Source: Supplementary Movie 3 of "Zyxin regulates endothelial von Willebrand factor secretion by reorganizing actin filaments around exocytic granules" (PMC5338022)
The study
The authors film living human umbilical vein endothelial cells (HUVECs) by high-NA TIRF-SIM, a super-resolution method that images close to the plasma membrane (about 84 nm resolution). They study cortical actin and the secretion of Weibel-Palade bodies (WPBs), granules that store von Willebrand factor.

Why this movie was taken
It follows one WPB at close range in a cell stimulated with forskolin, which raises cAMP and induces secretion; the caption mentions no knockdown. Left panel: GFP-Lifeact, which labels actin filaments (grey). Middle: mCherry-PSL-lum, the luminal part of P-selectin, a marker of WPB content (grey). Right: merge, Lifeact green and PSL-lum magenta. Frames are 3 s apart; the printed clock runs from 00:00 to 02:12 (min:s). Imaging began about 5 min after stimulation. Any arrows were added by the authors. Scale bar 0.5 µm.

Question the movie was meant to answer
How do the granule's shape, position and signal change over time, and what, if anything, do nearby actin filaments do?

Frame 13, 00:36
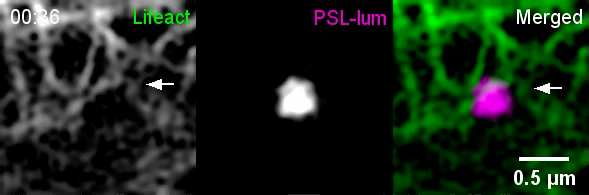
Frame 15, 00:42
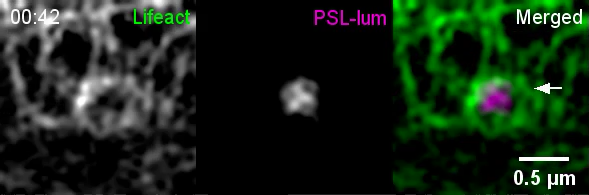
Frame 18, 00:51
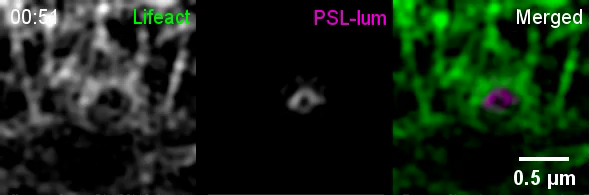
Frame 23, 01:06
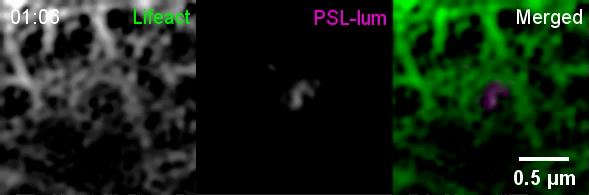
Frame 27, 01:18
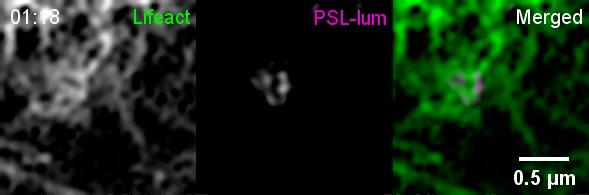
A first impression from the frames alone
Rod collapse and outward cargo spread are separated by about 63 s, and most PSL-lum signal returns. Seen: the rod becomes a rounded body between 00:33 and 00:36 with no loss of total signal. It dims to about a fifth by 00:45-00:51 and stays dim until 01:33. It then doubles at 01:36 and spreads at 01:39, regaining roughly four-fifths of the post-collapse signal. Known: rounding reports loss of von Willebrand factor tubule order, and TIRF brightness depends on depth. Inference: the granule entered a long intermediate state, disordered but still loaded and drawn away from the membrane, perhaps with a narrow pore, before real expulsion. If so, PSL-lum dimming after rounding would be wrongly scored as release in standard TIRF assays. Rounding before any fusion, or a second carrier supplying the later signal, is not excluded.

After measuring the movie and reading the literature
Granule rounds, dims, then ejects retained cargo
In this film a blood-vessel cell's clotting-factor granule turns from rod to ball, fades for about a minute, then brightens and spreads its contents at the cell surface; the authors already report this sequence and read it as the granule being pulled inward before release.

The tests that would settle mechanism, namely depth, pore opening and total cargo for this granule, cannot be run on these files. The description itself holds for this one granule.

Between 00:33 and 00:36 the rod becomes a compact ball without losing displayed signal. Most PSL-lum signal then fades, and from 00:45 to 01:33 the body stays at about 0.18 of its post-collapse level, or half its starting level. It doubles at 01:36 and spreads at 01:39, returning to about 0.86 of the post-collapse level, 63 s after collapse. Bright frames saturate and background is clipped, so fractions are approximate.

One of five other movies opened repeats it fully. In Movie 1 a rod rounds within 3 s, VWF and PSL-lum dim from 00:24, and both burst at 01:12, VWF far brighter than before. That argues that cargo was retained there. Other events speak against a general rule. Movie 5 dips only about 20%, and zyxin-depleted Movie 7 fades slowly with no burst in the frames available. Fig. 2d and Supp. Fig. 3b and 3c show PSL-lum fading without visible return. So PSL-lum return is seen in two of five unperturbed PSL-lum events I looked at. In Movie 1 PSL-lum vanishes soon after the burst, whereas here it lingers.

The best explanation for this granule is that, collapsed but still loaded, it moves out of the thin illuminated layer and is then emptied. The authors' variable-angle TIRF shows such movement in VWF-labelled granules. Actin surrounds the ball within 3-6 s, fades, builds again and drops as cargo spreads. Contraction as the cause, fusion at rounding and a narrow pore are all untested here, and some early PSL-lum loss is possible.

The finding is already in the source paper. It states that fluorescence declines once granules become spherical, then VWF is expelled, and reads this as retraction. Fig. 2a appears to show this very granule and Fig. 2b plots the dip and second peak. The rounded, loaded state (PMC4169479) and a roughly 20-s delay between collapse and VWF expulsion (PMC13200706) are also known.

What remains is small. The movie clock gives 60-63 s, whereas Fig. 2a labels the spread 36 s and Fig. 2b peaks near 22 s; I cannot tell which time base is right. The caution that TIRF dimming may misdate release follows from the authors' own retraction reading and applies only to events like these two.

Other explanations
1. True early loss of part of the PSL-lum, with the return due to remaining cargo reaching the brightest part of the evanescent field. About 35% as a partial contributor, compatible with retraction. For: PMC13200706 scores P.sel.lum.mCherry as lost on collapse, with VWF leaving about 20 s later; three figure strips show fading without return. Against near-complete loss here: most signal returns.

2. A second carrier supplies the late signal. About 8%. For: frame 33 is two-lobed, the bright lobe lying below the old dim spot. Against: the dim spot persists throughout, no approaching carrier is seen, and Movie 1 repeats the sequence. Sampling at 3 s cannot exclude it.

3. Rounding without fusion, fusion coming only near 01:36. About 15%. For: no pore marker; the shZyxin granule stays round and bright for about 95 s. Against: collapse normally follows pore opening (PMC4169479), and an actin ring appears within 3 s.

4. Focus drift, bleaching or display artefact as the whole cause. About 2%. Bleaching cannot reverse; Lifeact structure stays sharp through the dim phase.

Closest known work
PMC5338022 (source, opened) is nearest: same granule, same dimming and expulsion, same retraction reading. Left as new: only the clock interval of this one event and its mismatch with the figure.

PMC13200706 (opened, passages, 2026): rod-to-sphere collapse with P.sel.lum.mCherry loss, VWF expulsion about 20 s later. Same order; differs because PSL-lum is scored as lost at collapse, by confocal after PMA.

PMC4169479 (opened, passages, 2014): transient fusion collapses the rod to a spheroid, with VWF retained and immobile. A rounded, loaded state is known; no later dim-then-burst in the passages read.

PMC6166140 (opened, passages, 2018): the actomyosin ring favours VWF release; P-selectin may be held by VWF after fusion; it differs from Han et al. on when actin forms.

PMC9167223 (opened, passages): paired TIRF and epifluorescence of WPB fusion at tips; the distal part can take seconds to collapse.

PMC4359923 (not opened, abstract opening only): actin coat contraction extrudes cargo from fused lamellar bodies.

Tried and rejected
- Clipping: collapse frames saturate and background is zeroed, so fractions are approximate; the dip and return remain.
- Duplicated frames: none. A trimmed file cannot be excluded, since the caption gives 71 frames.
- Second carrier: frame 33 lobes were examined; no approach seen, not excluded.
- Repeat count in Movie 2: the burst search returned mostly moving granules and was not shown to recover a known event, so it counts neither way.
- Moving-centroid actin values were replaced by fixed discs.
- Movie 8 was viewed only; its dimming was not measured.
- Against a uniform process: in Movie 1 PSL-lum almost vanishes within 6 s of the burst, whereas here the deposit lasts to the end of the film, 33 s later.

